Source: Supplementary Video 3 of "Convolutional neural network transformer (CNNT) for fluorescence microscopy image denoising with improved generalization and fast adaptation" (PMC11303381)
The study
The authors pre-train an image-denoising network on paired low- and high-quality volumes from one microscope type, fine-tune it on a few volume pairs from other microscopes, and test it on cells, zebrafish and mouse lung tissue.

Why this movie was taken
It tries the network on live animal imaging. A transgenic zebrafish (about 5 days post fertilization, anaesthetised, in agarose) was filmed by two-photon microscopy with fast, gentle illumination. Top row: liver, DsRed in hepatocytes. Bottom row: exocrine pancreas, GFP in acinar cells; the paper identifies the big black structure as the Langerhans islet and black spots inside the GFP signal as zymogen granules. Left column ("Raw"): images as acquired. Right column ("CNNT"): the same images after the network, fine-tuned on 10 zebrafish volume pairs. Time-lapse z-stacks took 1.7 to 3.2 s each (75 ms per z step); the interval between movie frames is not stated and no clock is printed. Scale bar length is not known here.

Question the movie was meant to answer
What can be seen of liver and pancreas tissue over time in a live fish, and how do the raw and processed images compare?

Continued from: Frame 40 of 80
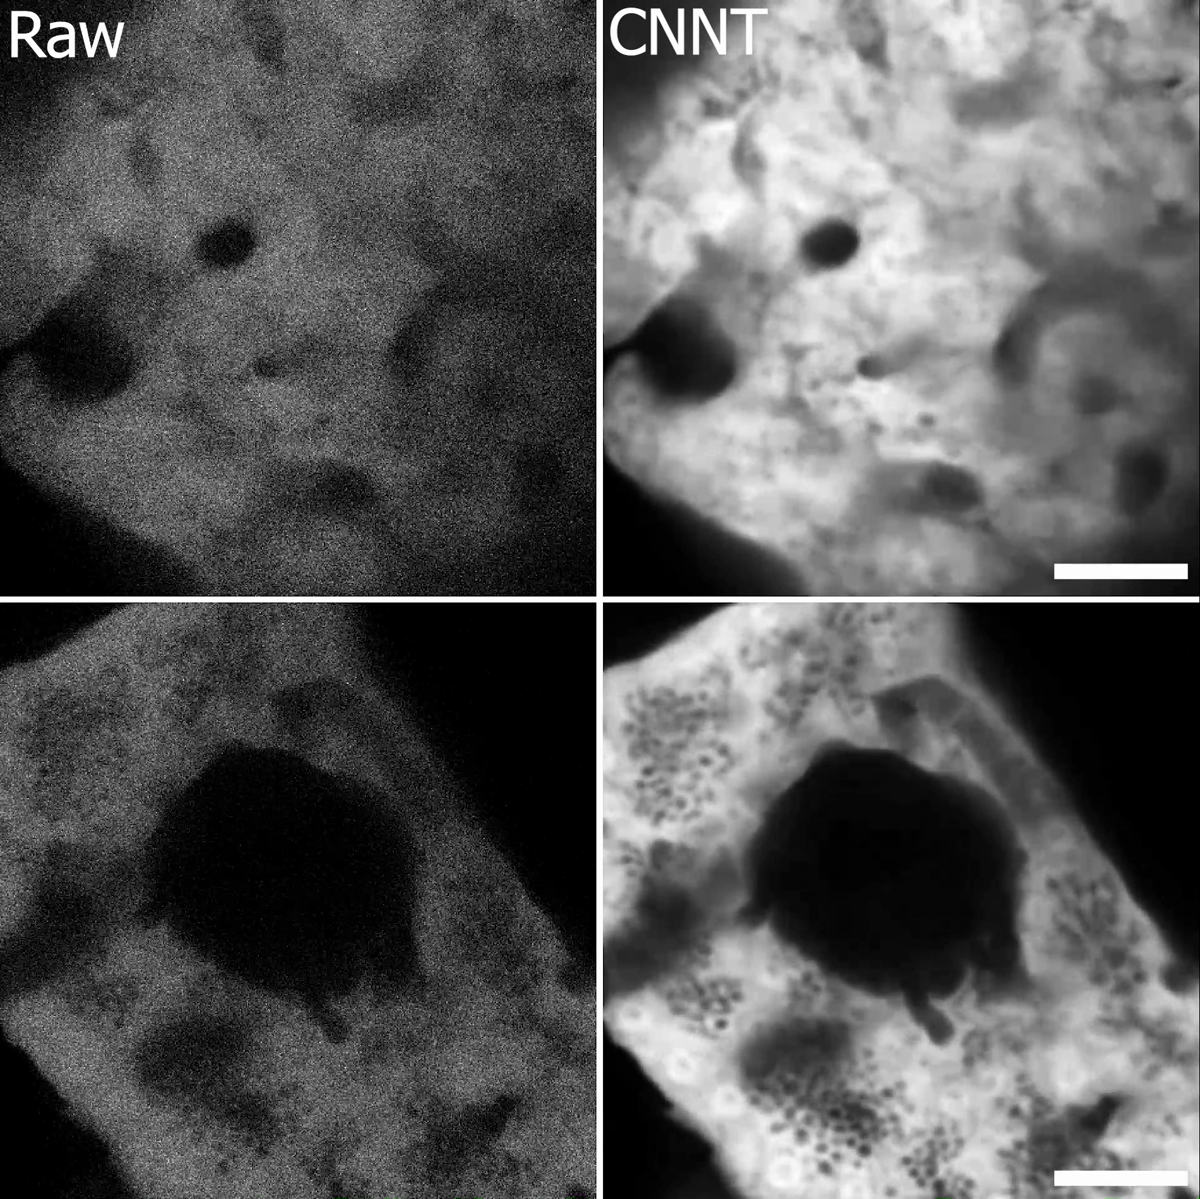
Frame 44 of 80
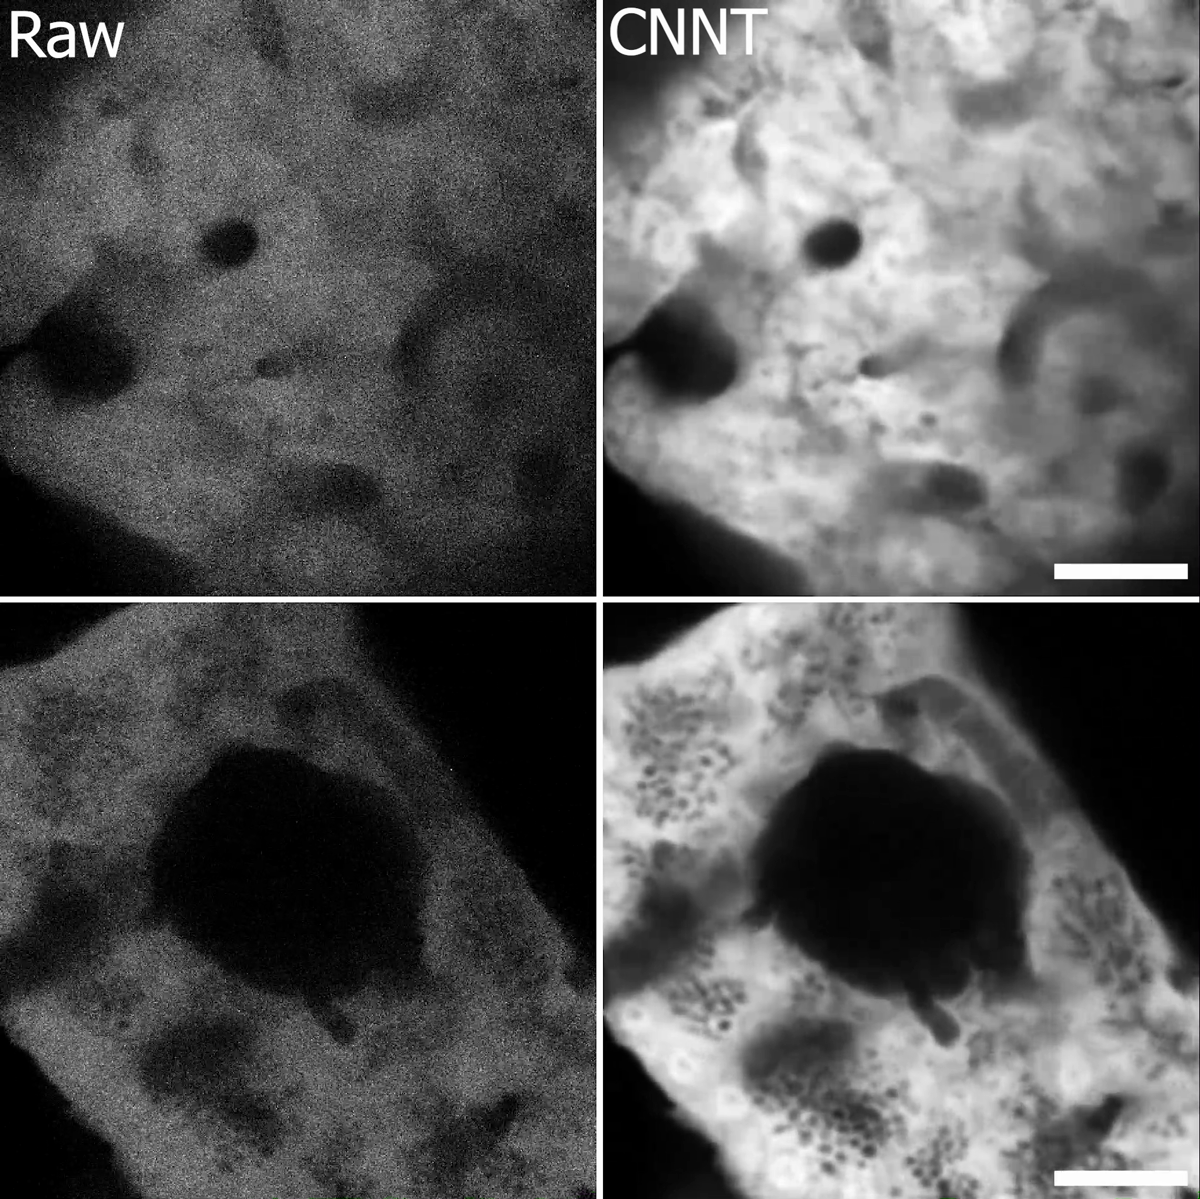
The pancreas is pushed again after a pause. It stays almost still for most of the interval, then in the last frame the islet and its finger-like extension step toward the nearest margin by more than 2% of the islet's width, in the raw images too. The whole gland goes with them: the margin follows, the granule clusters beyond the islet move nearly as far, and the acinar cells between islet and margin move slightly further, while tissue at the opposite side moves least. Movement this broad fits a push on the organ from outside rather than local giving around the islet, and a small depth change may add to it. The granules beside the islet blur but remain clustered, with no visible secretion.

In the liver, the oval space, narrow slit and deeper gap shift slightly in the same direction, away from the liver's nearby edge. The oval becomes only a little rounder, and the edge space does not clearly bulge. Here hepatocyte tissue is being carried along more than vessels are filling. The repeated direction and quick step fit an intermittent push from heartbeat or gut, but the source is out of view.

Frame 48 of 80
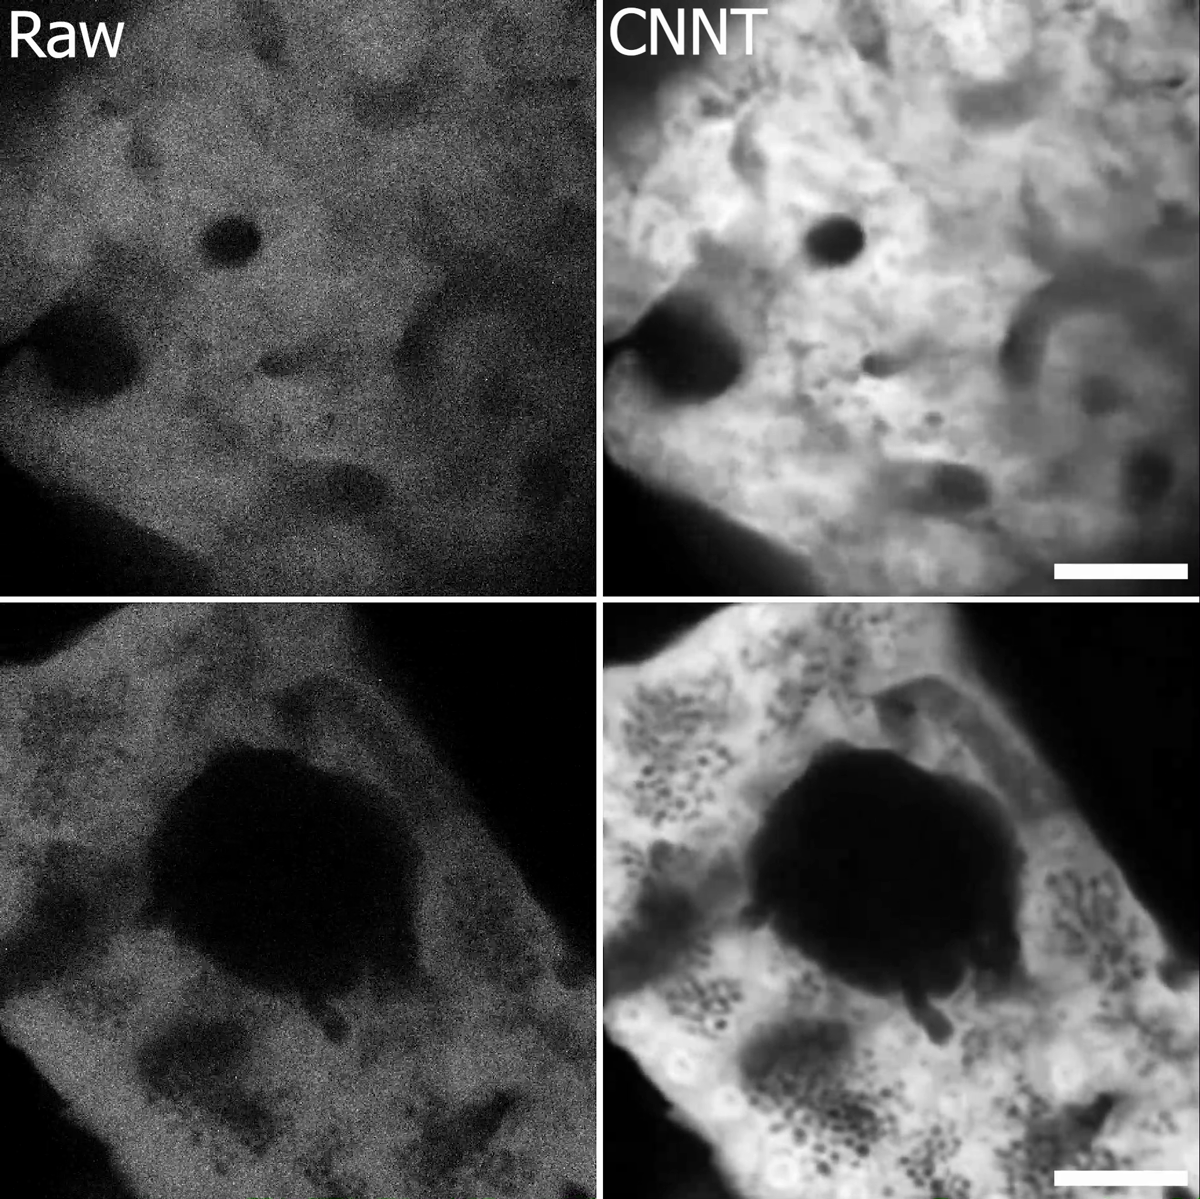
The pancreas recoils while the liver moves into another excursion, so one push shared in step by both glands, which my last note leaned toward, now looks less likely. The islet and its finger-like extension move back from the nearest pancreatic margin over a few steps, in the raw images too, and the margin, the acinar cells beside it and the granule clusters beyond the islet come back with them. The organ as a whole is springing back. As it does, the zymogen granules between islet and margin become clearer, lying in branching rows that perhaps converge on an acinar lumen. They were present before, so this is returning focus, not new packing or secretion.

The liver does not follow that course. Its oval space is rounder in one volume, tilted in the next and rounder again in the last, as the edge space widens, the slit and deeper gap shift the same way and the liver margin draws inward. Hepatocyte tissue is again being carried along. If the glands were filmed separately, heartbeat or gut movement could drive each at a different phase.

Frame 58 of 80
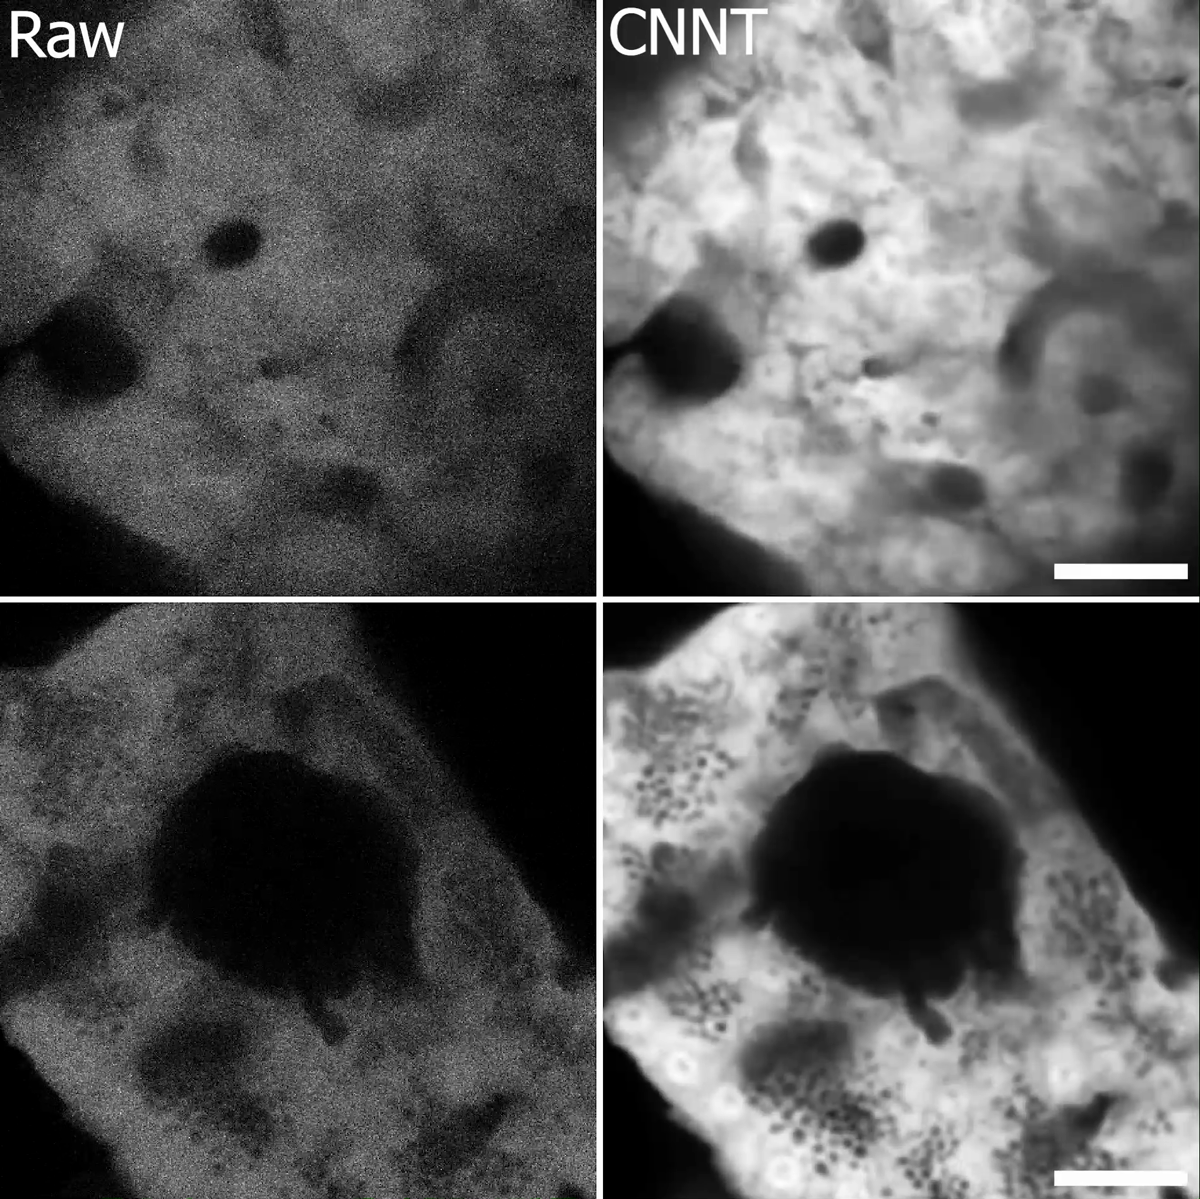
The liver keeps rocking volume by volume and is caught here near its narrow form. The oval space tilts, rounds and tilts again several times through the interval, and the edge space gains and loses its upper bulge with it as the liver margin draws in and out, in the raw images too. Hepatocyte tissue is therefore still being displaced in a regular rhythm, with no sustained filling or emptying of vessels; pulsing walls could contribute.

In the pancreas, the islet, its extension and the acinar tissue swing once toward the nearest margin early in the interval, by about 1% of the islet's width, and return over the next volumes. After that the gland quietens and such swings are no longer clear. Its straightened margin has meanwhile begun to bend in slowly where the notch used to be, probably as the imaged depth drifts. The granule rows between islet and margin blur with the swing and stay somewhat soft, without losing the cluster, which suggests movement, focus or noise rather than secretion. My suggestion that those rows converge on a lumen therefore rests on detail too variable to be secure.

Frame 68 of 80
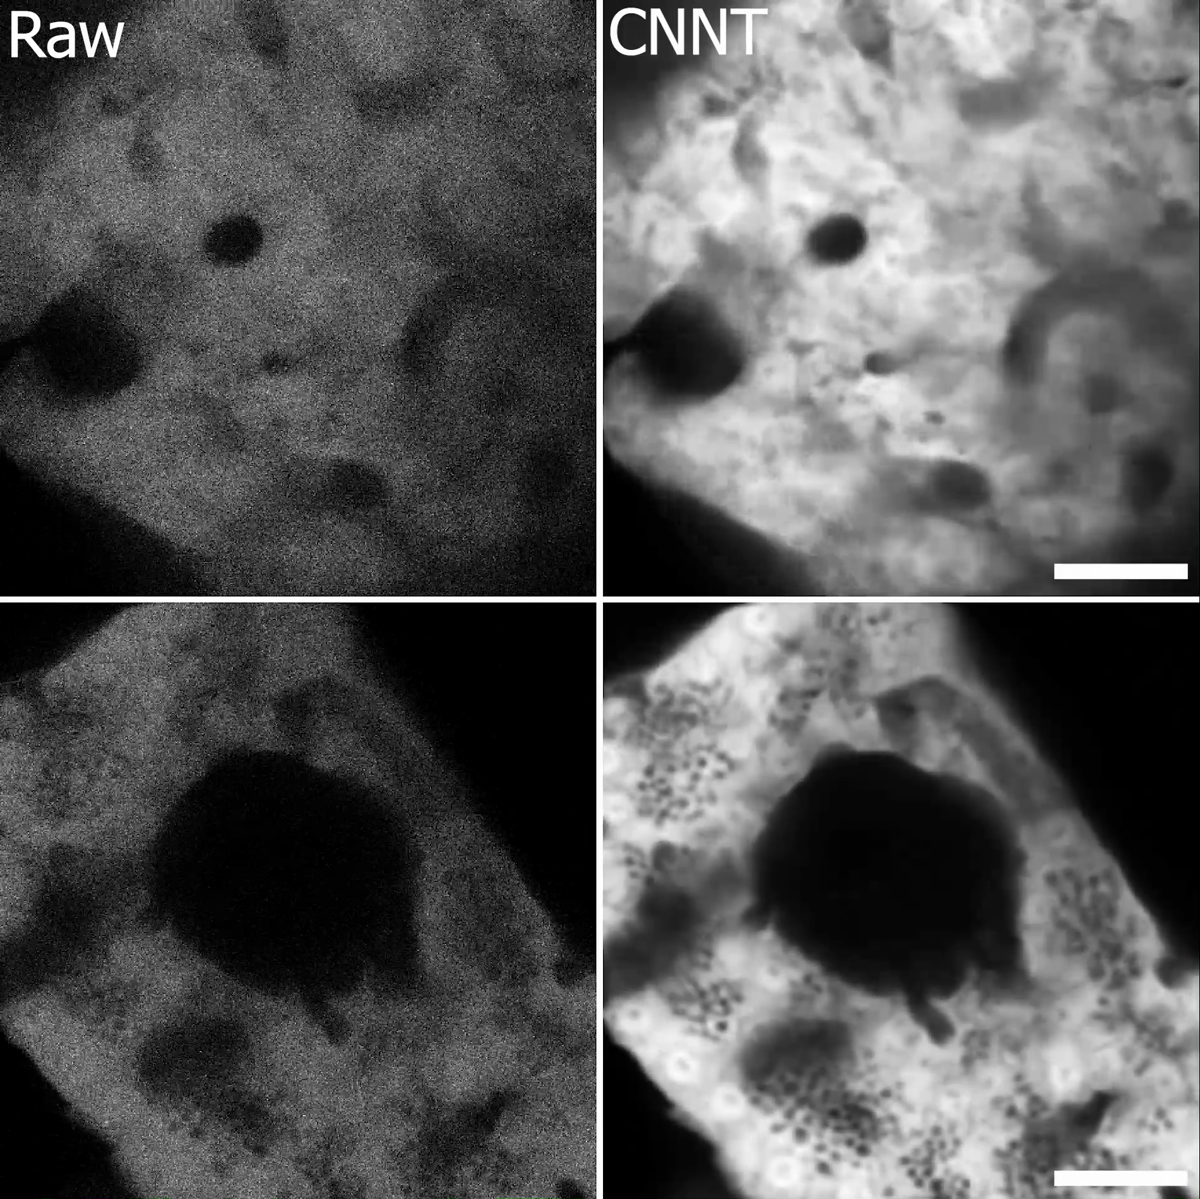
The pancreas slowly changes plane: the notch in its acinar margin opens again in the middle of the interval, separating two lobes of acinar tissue, and the zymogen granules beside it come into clearer view, in the raw images as well for the margin. The change continues gradually, so it is probably a slow drift of depth or position of the gland, not granule production or secretion. The islet and its extension move only slightly toward the nearest margin, and the faster swings seen earlier have died away. Acinar cells keep their granule clusters.

The liver keeps rocking around a resting position and ends in another excursion, with no net filling or emptying. The oval space alternates between rounder and narrower, tilted forms, then rounds up clearly in the last volume as the edge space regains its upper bulge, in the raw images too. The liver margin draws inward and the deeper gap and slit shift, while the nearby fine dots fade. Hepatocyte tissue is therefore probably shifting and changing depth slightly; pulsing vessel walls could add to this.

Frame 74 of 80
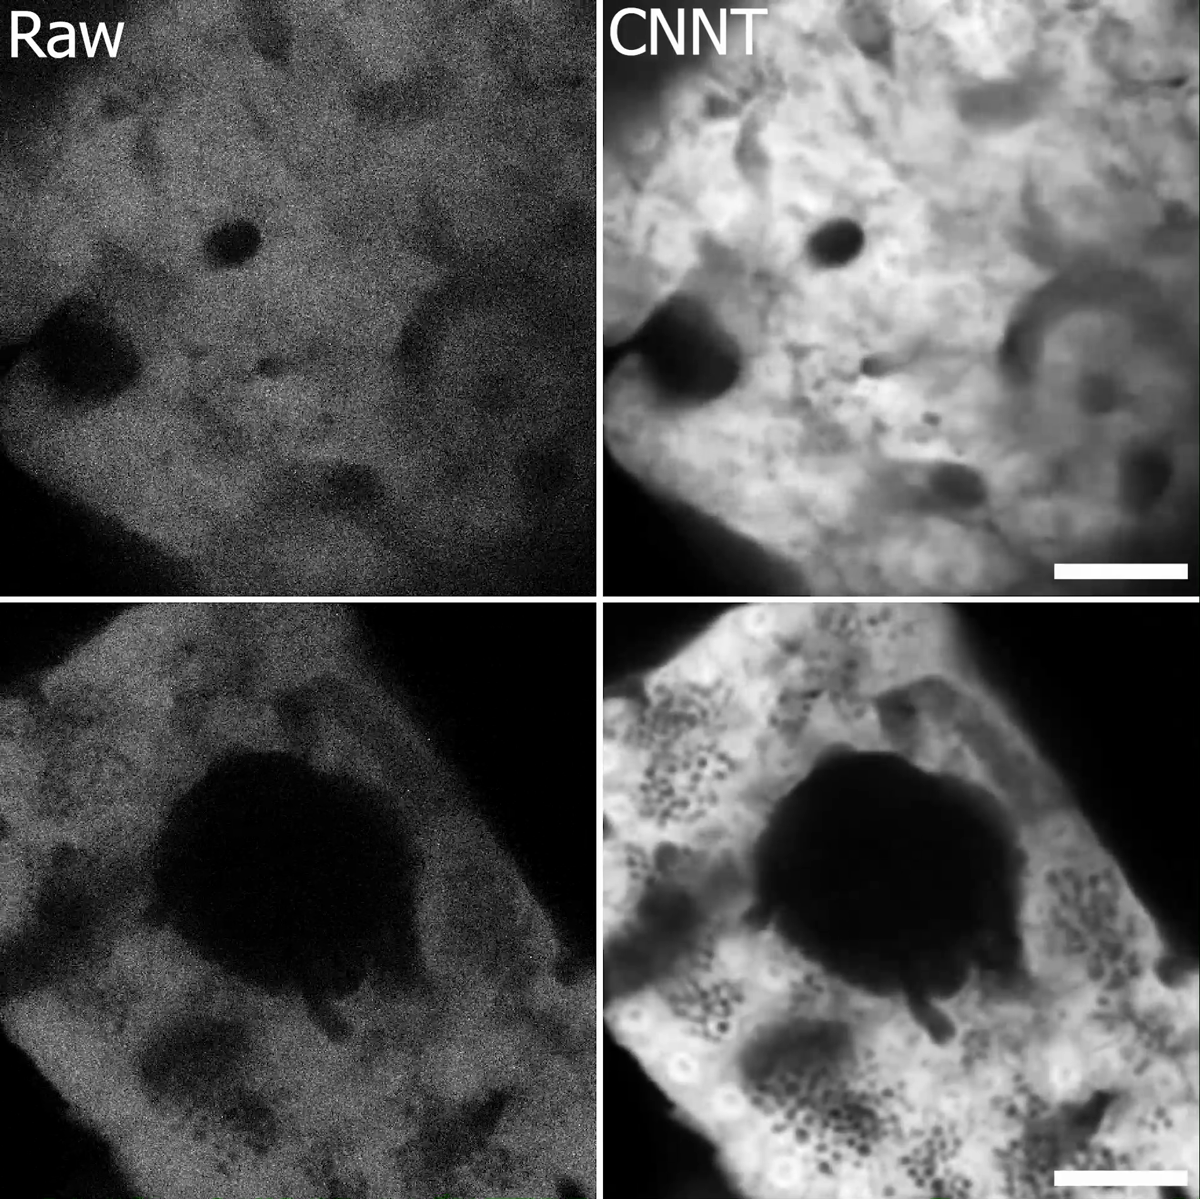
The liver recoils from its latest excursion, rocks out again twice more weakly, and is caught in its narrow phase with no lasting change. The oval space goes from round to a narrower, tilted form in the first step, and the space at the liver's edge loses its upper bulge. In two later volumes the liver margin draws inward again and returns, with little rounding of the oval, and the raw images show the same end-to-end change. Meanwhile the slit shifts back toward that edge and the cluster of fine dots among the hepatocytes reappears. These dots have often faded in excursions and returned on recoil, so the same hepatocytes, perhaps with their lipid droplets or other vesicles, are probably moving in and out of the imaged plane. Vessel walls relaxing alone would not explain that, though some pulsing could coexist.

In the pancreas, the islet and its extension move only a trace further in their slow drift, the reopened notch persists and acinar cells keep their zymogen granules clustered. With the pancreas this steady while the liver still rocks, the two motions need not share a cause, and there is no visible secretion.

